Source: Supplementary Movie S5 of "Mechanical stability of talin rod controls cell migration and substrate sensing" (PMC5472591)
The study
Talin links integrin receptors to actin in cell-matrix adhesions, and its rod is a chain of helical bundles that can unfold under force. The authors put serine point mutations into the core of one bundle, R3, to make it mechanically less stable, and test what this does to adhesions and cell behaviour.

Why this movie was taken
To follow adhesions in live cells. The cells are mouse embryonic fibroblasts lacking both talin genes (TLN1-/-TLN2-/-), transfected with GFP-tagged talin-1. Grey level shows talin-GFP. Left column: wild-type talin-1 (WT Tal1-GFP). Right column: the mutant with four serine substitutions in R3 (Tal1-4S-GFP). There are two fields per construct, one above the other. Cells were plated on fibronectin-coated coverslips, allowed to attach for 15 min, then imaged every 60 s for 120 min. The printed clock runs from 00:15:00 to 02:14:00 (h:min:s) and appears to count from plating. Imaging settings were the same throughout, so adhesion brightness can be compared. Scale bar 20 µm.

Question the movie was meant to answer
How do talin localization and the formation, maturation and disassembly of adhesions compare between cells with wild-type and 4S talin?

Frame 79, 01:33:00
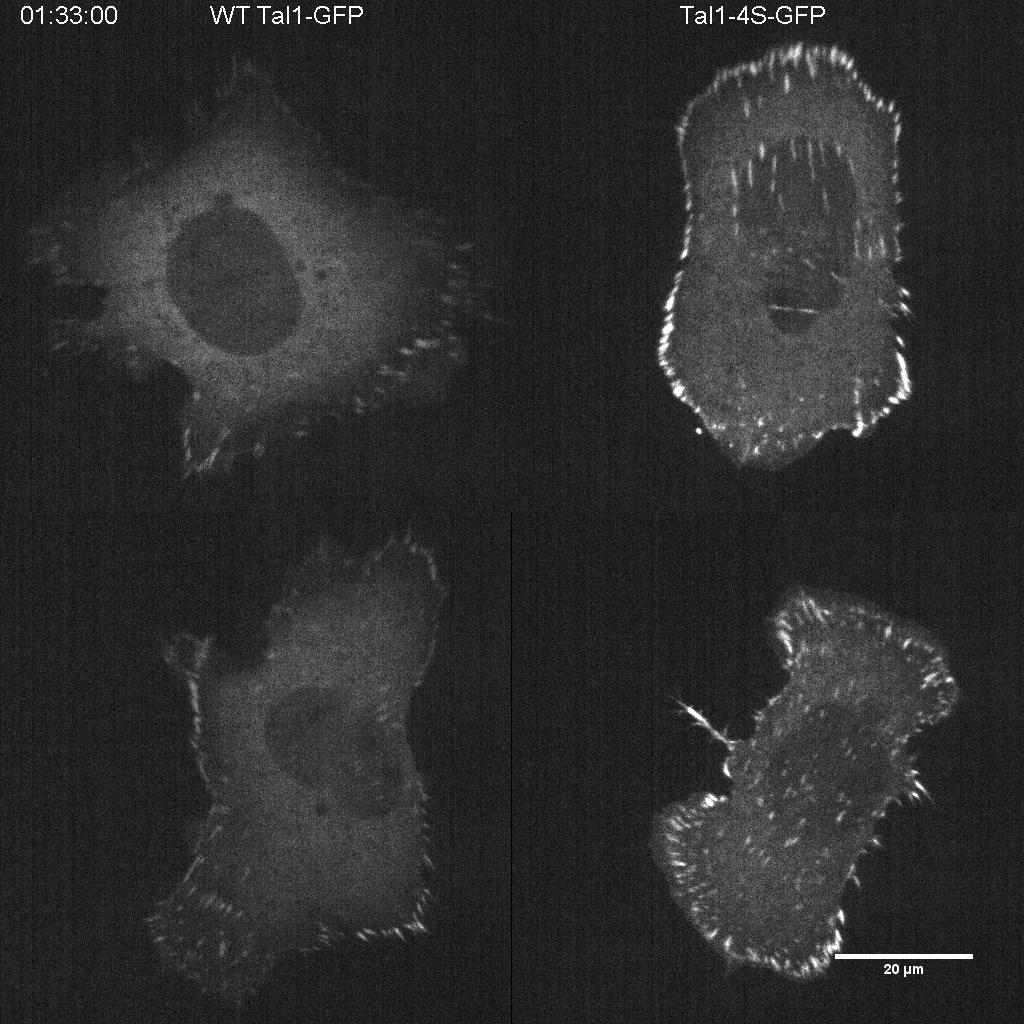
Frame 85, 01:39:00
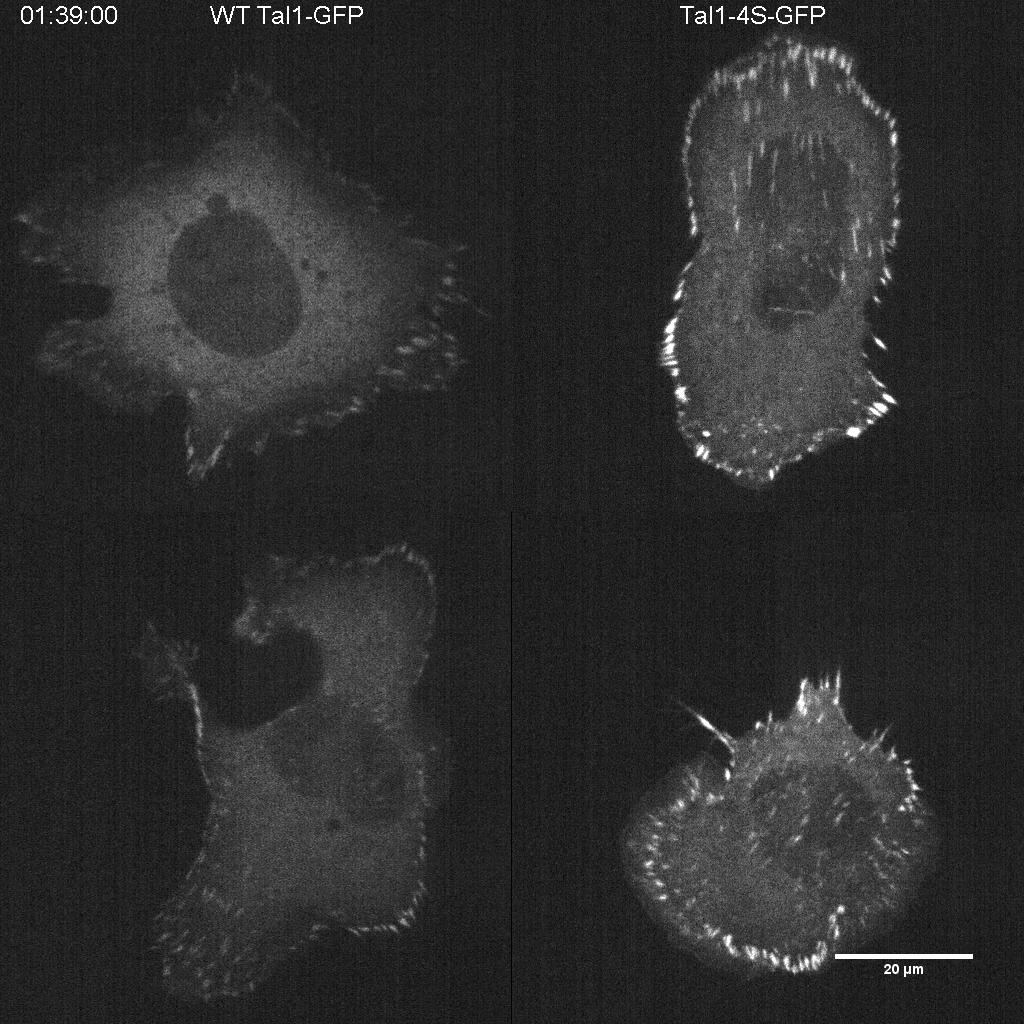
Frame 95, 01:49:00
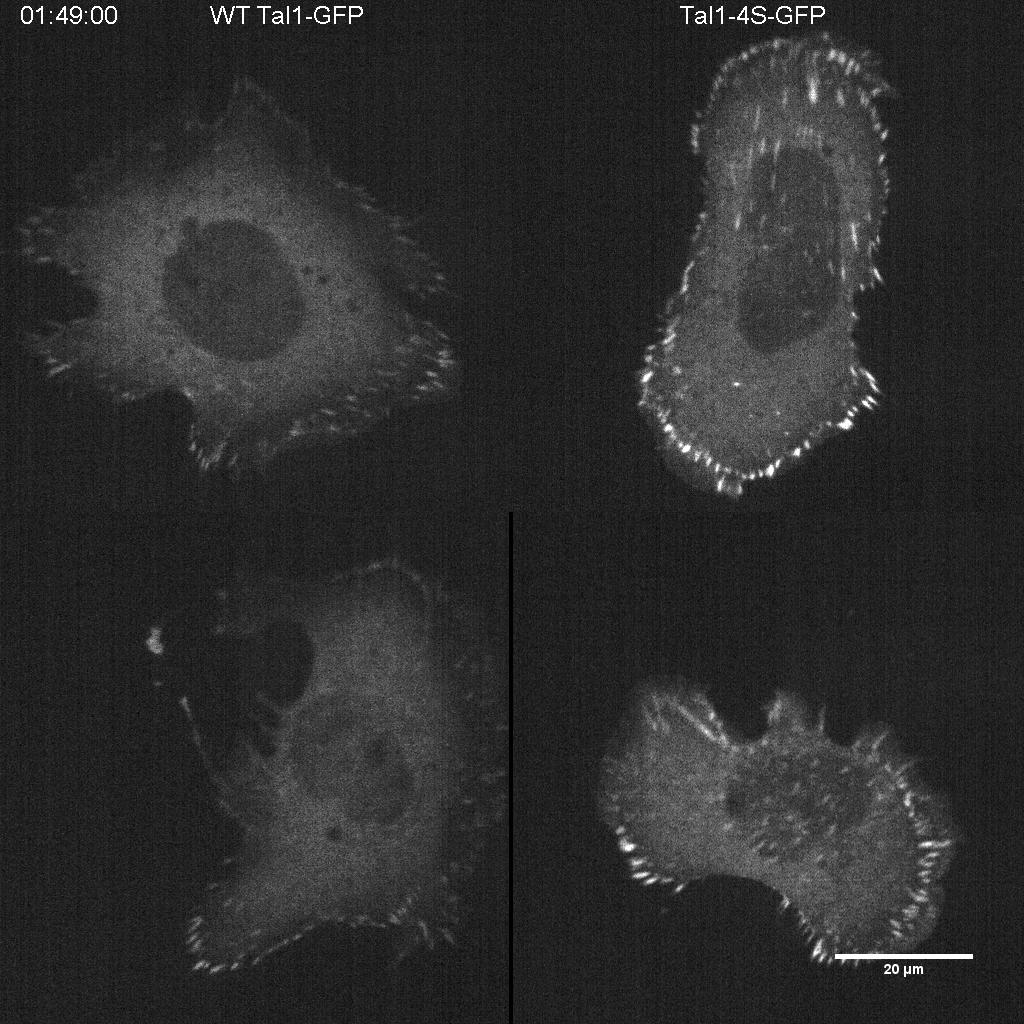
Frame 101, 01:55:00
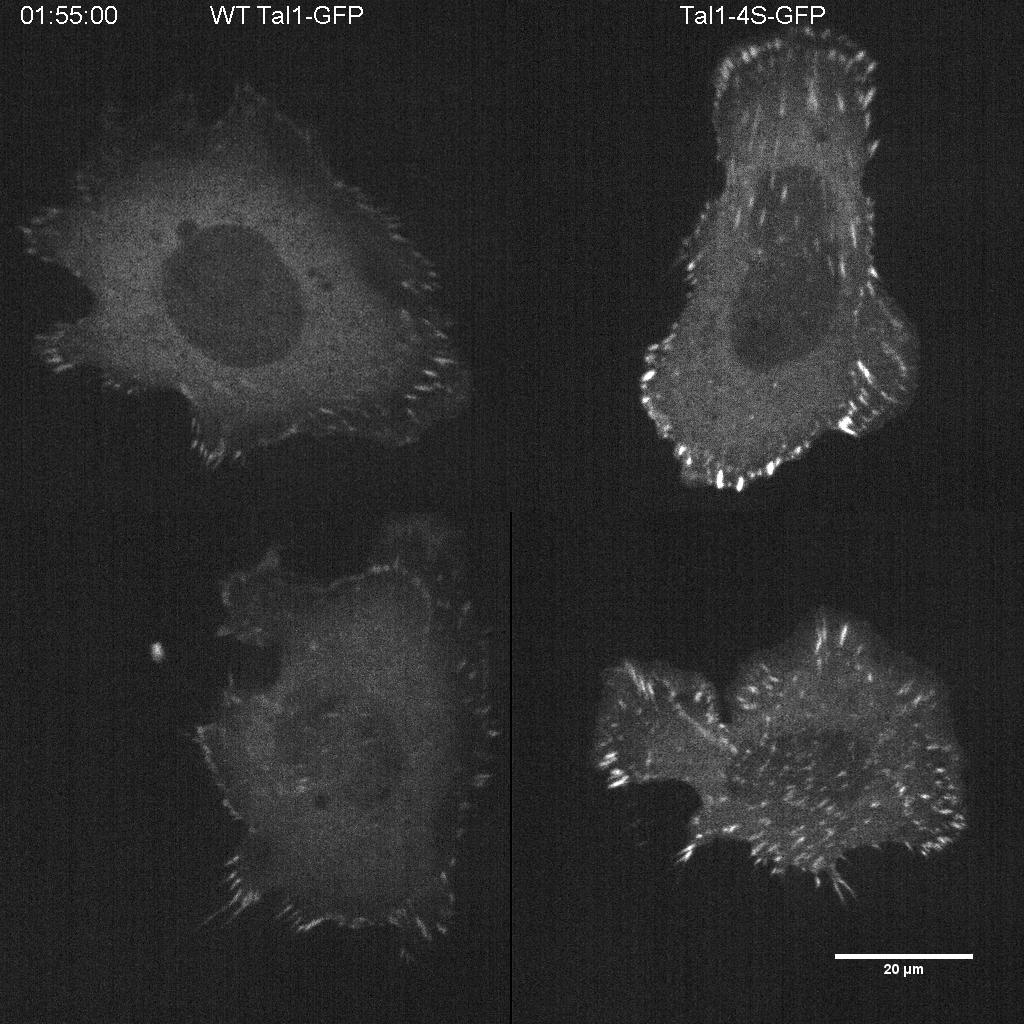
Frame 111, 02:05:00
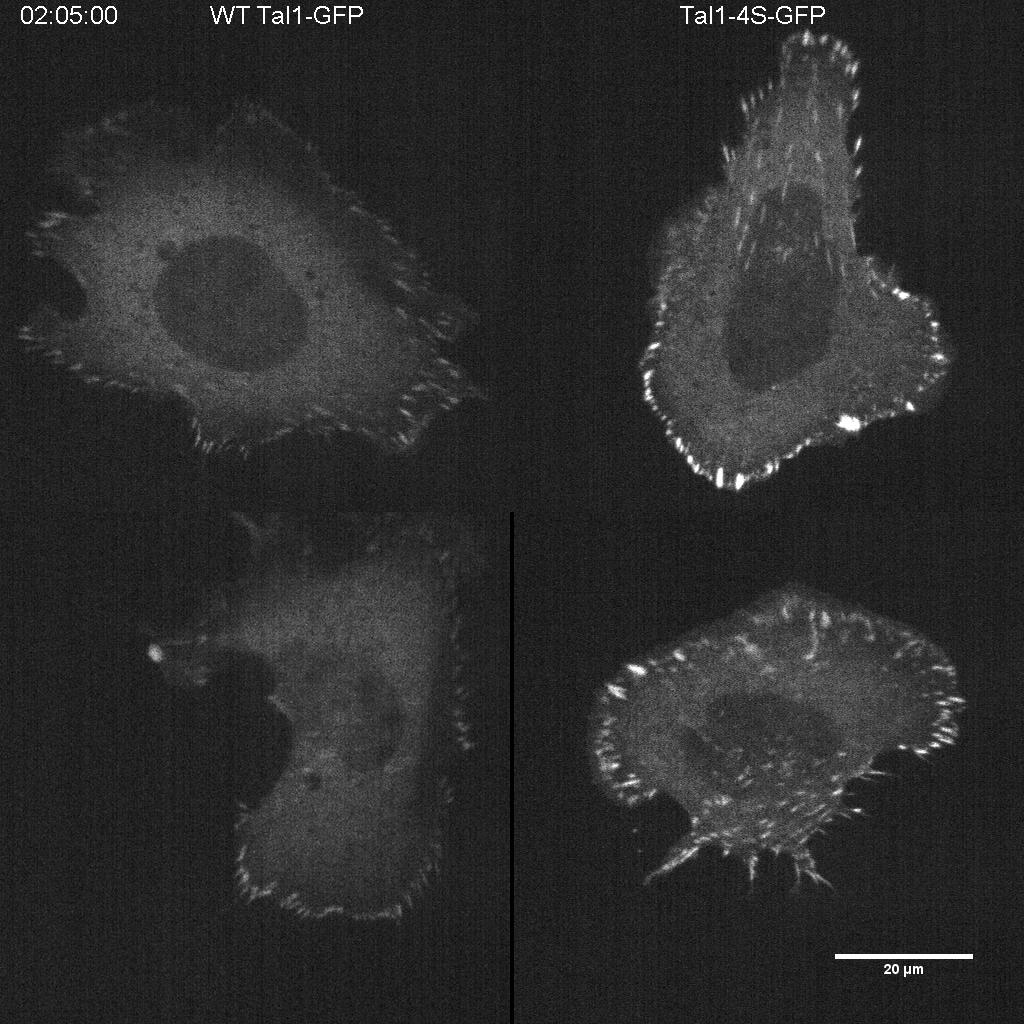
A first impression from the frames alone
The enclosed tether persists as a long talin-4S line inside the cell, more like a decorated actin bundle than a focal adhesion. Seen: after the lamella surrounds the tether at about 1:46, a thin line roughly 10 µm or more long runs from near the edge toward the nucleus. It is still visible at 2:00, then fades. It is longer and thinner than neighbouring edge adhesions. Known from other work: the talin rod has actin-binding sites beside R2R3. Inference: talin-4S with an easily opened R3 may bind along an actin bundle. A membrane fold, a retraction fibre trapped under the lamella, or a row of small adhesions would look similar.

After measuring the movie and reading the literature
Talin line marks a re-covered cell tether
In one mutant cell, when the cell edge spread back over a thin tether the cell had left behind, a talin line stayed along the tether's track for about 15 minutes, turned patchy and faded; this looks more like old attachment sites being reused than talin coating an actin cable, but nothing except talin was imaged.

The deciding tests could not be run: the movie shows talin-GFP only, so integrin, actin and membrane are unseen, and there is one enclosed 4S tether in one cell.

What is seen. A bright tether in the lower talin-4S cell slides inward at about 0.47 µm/min and its outer track dims. The cell then spreads back over it. A talin line 9-12 µm long appears on that track inside the cell in frames 91-96 and fades by about frame 110. It stands above parallel null tracks after focus returns. The first reader was right that it is real and long. It is not thinner than edge adhesions: 0.70-0.82 µm against medians of 0.53-0.67 µm. It is patchy from frame 97.

It is also not simple persistence. Contrast in the outer third went from 28 to 5.6 and back to 31, while the middle fell from 146 to 87 to 71 and the inner third from 85 to 78 to 19. So talin was regained in one third and lost in the other two. The change spans a loss of focus (frames 86-94), which limits what can be said about amounts.

Does it follow actin? The pattern showed no shift of the size actin flow would give. The method recovered the sliding tether's motion in three of four tests, but correlations are modest, and a stationary anchored stress fibre would look the same. The paper finds that 4S accumulates in adhesions without R4-R12, the region holding the actin site invoked. The actin-bundle idea is therefore unsupported, not excluded.

The wild-type comparison is weak. One wild-type tether also carries a patchy talin line when a lamella meets it, but it was already patchy and did not exceed its earlier brightness. It shows only that a patchy line along a tether does not need 4S.

The best inference, at about 55%, is adhesion sites reused along the cell's own retraction fibre. PMC10920918 shows this directly with paxillin and beta5 integrin. A membrane tube filled with cytoplasm remains a serious rival. The source paper does not discuss tethers, and no figure I viewed shows one being re-covered. What is left as new is small: talin seen on such a track, once. Talin imaged with integrin and a membrane dye in TIRF, in several wild-type and 4S cells, would settle it.

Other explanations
Membrane fold, or trapped tubular fibre filled with cytosolic talin-GFP (about 20%). For: near-continuous, wider than edge adhesions, outer-third gain coincides with arrival of cytoplasm and with defocus. Against: contrast of 30-60 over a background of about 70-90 that includes camera offset; patchy. Untested without a membrane dye. || Talin-4S along an actin bundle through ABS2 (about 15%). For: long and near-continuous; R3 is reported to inhibit ABS2 (PMC4686655). Against: no detected flow, but a stationary anchored stress fibre would give the same result, so this is not excluded; 4S still accumulates in adhesions when R4-R12 is deleted (Fig. 3f,g), which bears on adhesions, not on this line. || Fibrillar or central adhesion of the kind 4S favours (about 10%). For: Fig. 5g,k central 4S streaks. Against: starts on the tether track and fades within about 15 min. || Pure focus or drift artefact: excluded for the line itself (present after refocus, above null tracks), not for the size of the outer-third regain.

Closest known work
Nearest: PMC10920918 (opened). On re-spreading across a retraction fibre still joined to the cell, paxillin is deposited on the existing beta5-integrin scaffold (Fig. 6b,c, 15 adhesions, 3 experiments); inward-sliding focal adhesions leave such fibres (Fig. 5). Same: the order of events. Differs: C2C12 cells, integrin and paxillin imaged. Left as new: only that talin(-4S) is seen on such a track, in one cell, and that the line then fades within about 15 min. PMC4167701 (opened): lamellipodia overrun filopodia shaft adhesions, which are lost early if the edge does not pause; filopodia and beta3 integrin, not retraction fibres. PMC4686655 (opened): R2R3 deletion stabilises adhesions partly through ABS2; no tethers.

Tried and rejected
Dropped on checking: 'the WT tether becomes beaded' (it was already patchy) and 'the tether is reloaded' as a statement about the whole line (only the outer third rose). Straight-average widths are inflated by curvature, so short segments were used. Late remnant positions (frames 115-118) were captured by the moving edge and are excluded; frames 104-113 were used. Injected shifts reuse the same noise, so they show that the method can report a shift, not its sensitivity. WT endpoints were placed by hand. WT and 4S fade rates were not compared: one event each, different geometry.

